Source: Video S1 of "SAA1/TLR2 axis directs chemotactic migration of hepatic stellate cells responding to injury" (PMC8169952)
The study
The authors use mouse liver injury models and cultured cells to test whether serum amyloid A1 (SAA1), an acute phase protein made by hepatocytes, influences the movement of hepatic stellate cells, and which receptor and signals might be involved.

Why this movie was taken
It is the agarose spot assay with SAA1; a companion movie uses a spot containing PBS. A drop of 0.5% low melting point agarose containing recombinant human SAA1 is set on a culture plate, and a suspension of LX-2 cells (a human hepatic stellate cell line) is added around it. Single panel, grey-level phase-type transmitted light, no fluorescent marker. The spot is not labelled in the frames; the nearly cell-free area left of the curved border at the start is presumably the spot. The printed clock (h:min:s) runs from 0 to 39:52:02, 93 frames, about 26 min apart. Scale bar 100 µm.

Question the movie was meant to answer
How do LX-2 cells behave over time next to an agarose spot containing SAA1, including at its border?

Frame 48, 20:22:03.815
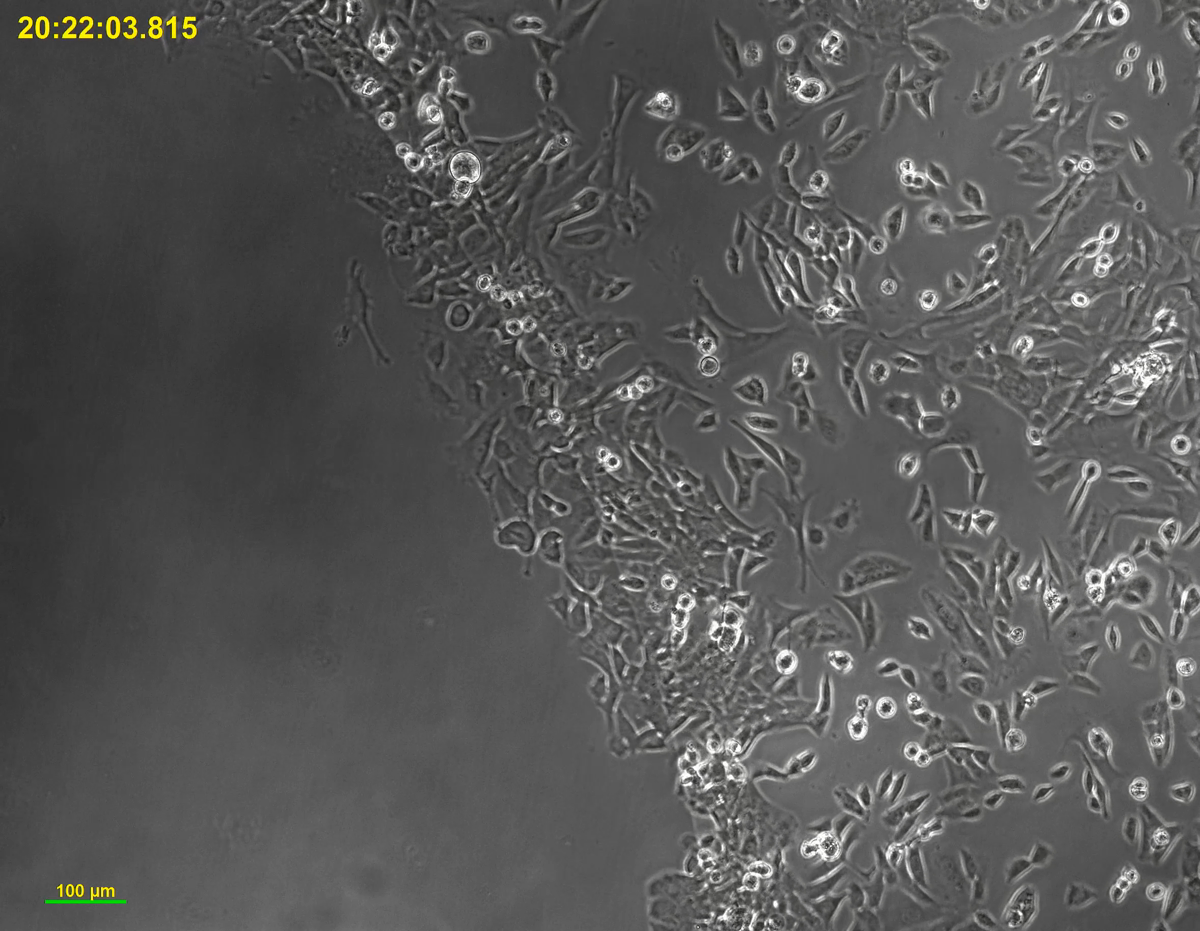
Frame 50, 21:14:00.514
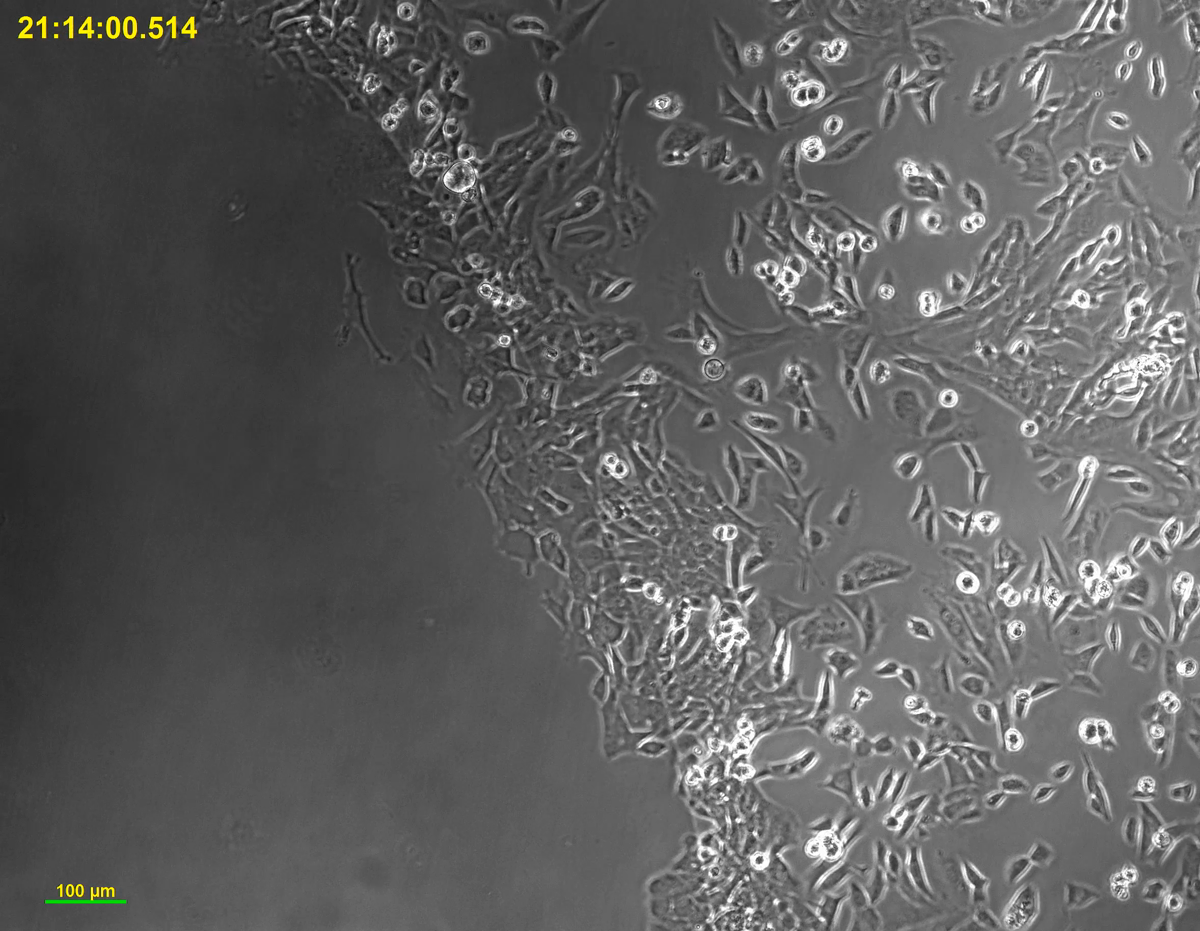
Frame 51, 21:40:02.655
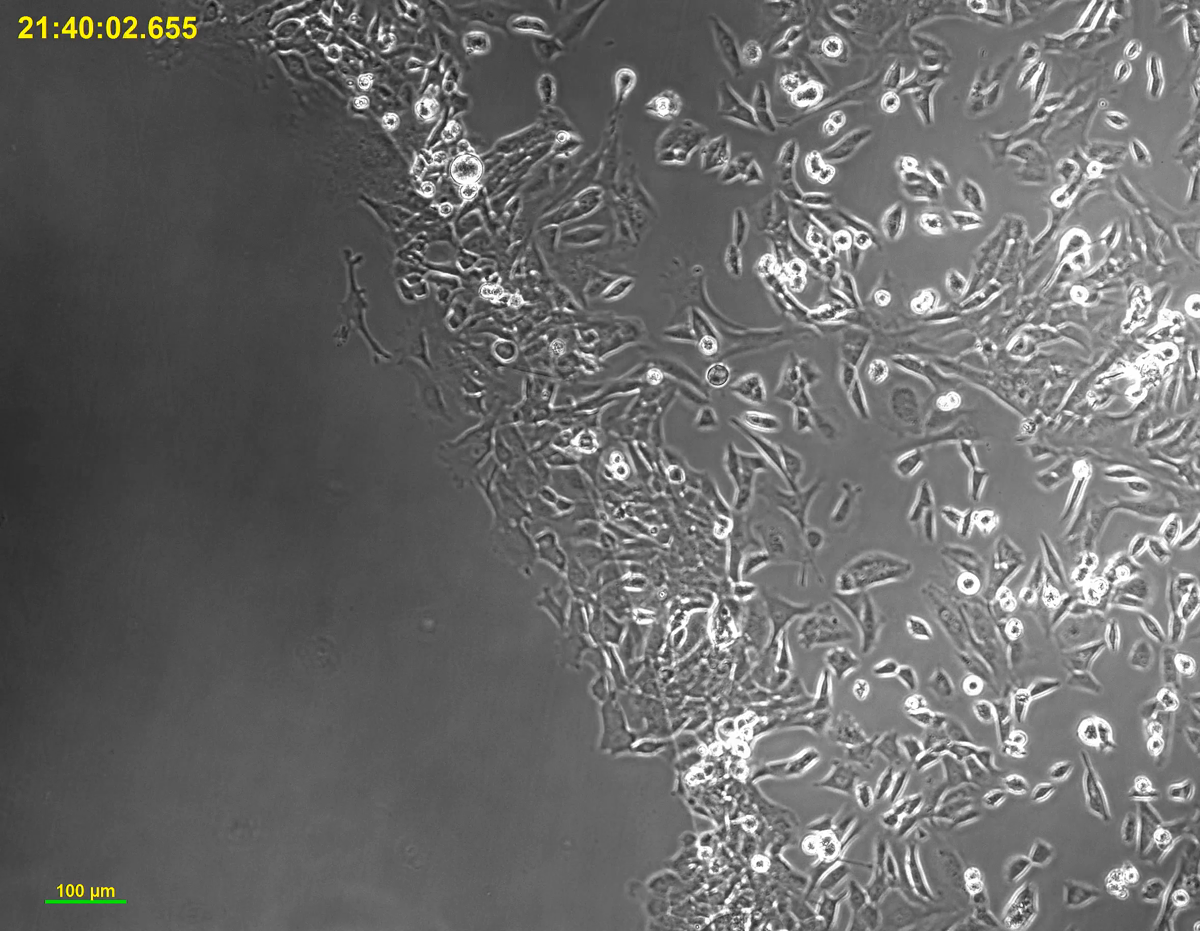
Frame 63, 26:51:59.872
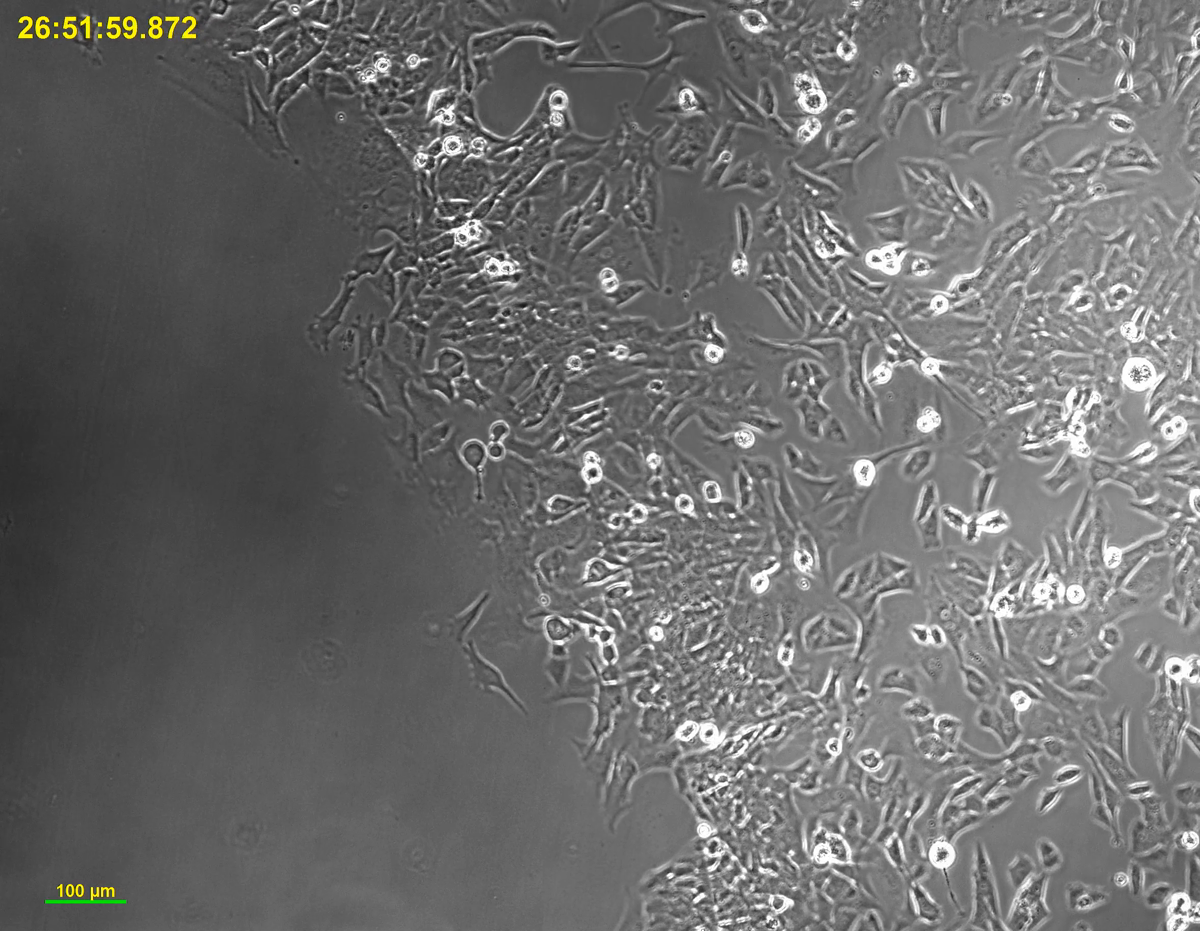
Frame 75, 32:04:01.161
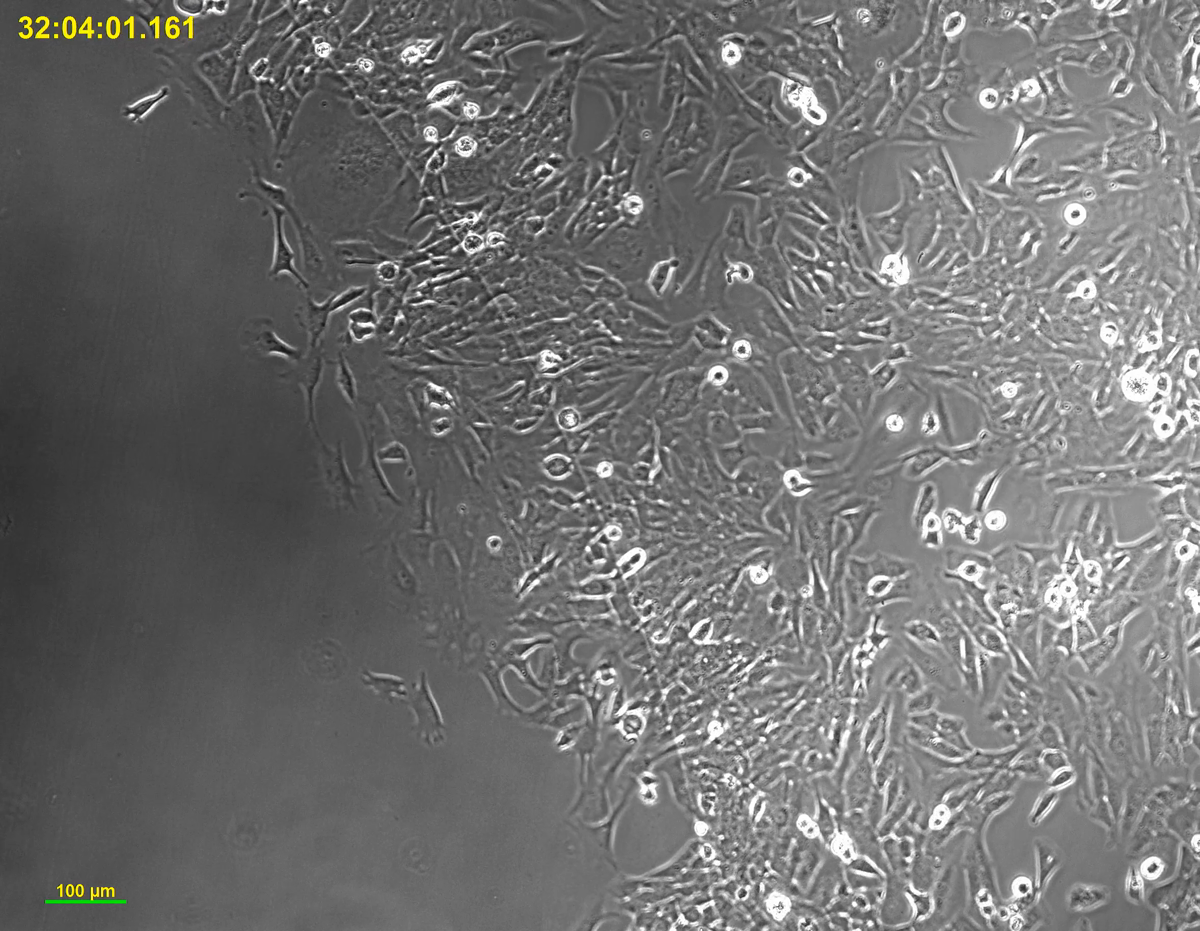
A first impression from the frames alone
Mitotic-type cells under the gel are broad pale discs early but bright, refractile spheres later, suggesting the gel loosens. Seen: rounding invaders at 17:46-21:14, and the large thin-ringed cells at the margin around 27:18-30:20, are wide, low-contrast discs. By 33:48-39:52 several rounding cells and doublets in the spot are bright-haloed and compact, like those on the plate, although discs still occur. Known: confinement flattens mitotic cells, and taller cells refract more. Inference: the mitotic cells act as a height gauge, and the gel-plastic gap widens with time or cells wedge it open. This could help explain faster entry after about 22 h without stronger SAA1 signalling.

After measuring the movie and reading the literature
Dividing cells beneath a gel become less flattened
In one field of one movie, cells rounding up to divide beyond the original edge of an agarose spot are narrower and brighter late than early (all 12 late cells brighter than all 9 early ones), while dividing cells on the open dish keep their width, which suggests the squeeze under the gel eases, although gel height was never measured.

Cells that divide round up and become tall. Pressed from above they stay wide and thin, and a thin cell has a weak halo in phase contrast. The first reader saw dividing cells beyond the edge of the SAA1 spot go from wide and pale to compact and bright, and inferred a loosening gel. Gap height, the test this needs, cannot be measured here.

The change is real in this one field, with corrections. The earliest frames are unsafe for brightness: at frame 52 all three movies shift and sharpen together. I therefore used frames 55 to 93. Some broad discs are giant cells, but the trend is the same without them. And late cells are not like plate cells: 28 of 29 cells from frame 55 are wider inside the halo than any of 48 plate mitoses.

In this period all 12 late cells have stronger halos than all 9 early ones, and 10 of 12 are narrower than the early median. Median diameter falls from about 25 to 20 µm and contrast rises from 0.90 to 1.46. Plate mitoses show no trend, even the 25 nearest the edge, though most of their halos are saturated. The trend remains with distance from edge and front held and in uncurated detections, more weakly. It is a difference between early and late more than a steady slope: within frames 55-71 neither measure changes significantly.

The best reading is that the squeeze eases where cells have entered. That is inference. Why it would ease is untested. Local propping by neighbours is not supported: with time held, crowded cells are narrower but dimmer. Background spots ahead of the invaders keep their contrast, against large focus drift. Smaller or stronger invading cells remain possible. The two other movies cannot help, since no cells enter their spots.

That loosening explains faster entry after 22 h is not shown; entry accelerates, but near the refocus, and cause could run either way.

The source paper counts migrated cells; its figures of this assay, including S2 and S3, show nothing on cell height or division. Mitotic flattening under gels is known (PMC7063569; PMC3382600), and pioneer cells opening space for followers is known for neutrophils (PMC12140350). What is left is a change over time inside an agarose spot, seen once: a plausible new case of known behaviour and a caution for late readings.

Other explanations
1. Smaller or stronger cells: later mitoses under the gel are smaller or press harder against an unchanged gel. Plate mitoses do not shrink (n=48), against a general size change; a change only in the invaders is untested. About 0.17.
2. Focus or lamp change. Explains much of the pale look in frames 42-51, not frames 55-93: plate mitoses, including the 25 nearest the edge, do not follow. Local tilt is not fully excluded. About 0.12.
3. Position or selection: trend holds with edge distance, front distance and x,y position partialled out. One unblinded reader chose the cells; uncurated detections agree but more weakly. About 0.08.
4. Late cells lie above others or above the gel, or the gel has torn or dissolved. They round up from and return to thin cells and the old edge line persists, though that line may be a residue on plastic. About 0.08.
5. Giant cells inflate the early group: rejected, same trend without them.

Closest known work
PMC12140350 (opened), nearest in mechanism: neutrophils entering under a liquid-liquid interface; pioneers lift it and go slowly, trailing cells go faster, and their number keeps it raised. Same: invaders open their own space. Differs: neutrophils, liquid interface, height imaged, no mitosis as gauge.
PMC7063569 (opened), nearest in readout: MCF10A mitoses under polyacrylamide gels; metaphase height falls from 20 to 8.5 µm under soft gel and 3 µm under stiff gel; Ras cells deform the gel more. Same: a gel flattens dividing cells. Differs: gel imposed, no easing over time.
PMC3382600 (opened): cells confined to 3 or 7 µm divide asymmetrically or into more than two daughters, and condensed chromosomes become easy to see. Same: flattened, sometimes multi-part divisions. Differs: fixed height.
PMC5430824 (opened): the agarose spot method; cells move between agarose and glass. No changing gap or mitosis in the passages found.
PMC12307229 (abstract only): leukocytes push outward to dilate paths. PMC7887597 and PMC4696517 (abstracts only): dividing cells push to make space.
LEFT AS NEW: only the change over time of mitotic flattening inside an agarose spot assay.

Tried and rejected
First edge and ring script gave a picture but no numbers; rerun with a faster transform. Raw detections were full of clock digits and scale-bar text, removed by eye and by masks. Persistent plate round cells were mostly dead or clumped, so I required new, transient cells. First front distance was faulty and was redone. Local propping by neighbours tested and not supported. Interphase brightness in the band 20-100 px past the edge rises (85-93 at frames 55-70, 95-105 at 73-91) while the plate stays 53-67; density changes too, so not used.

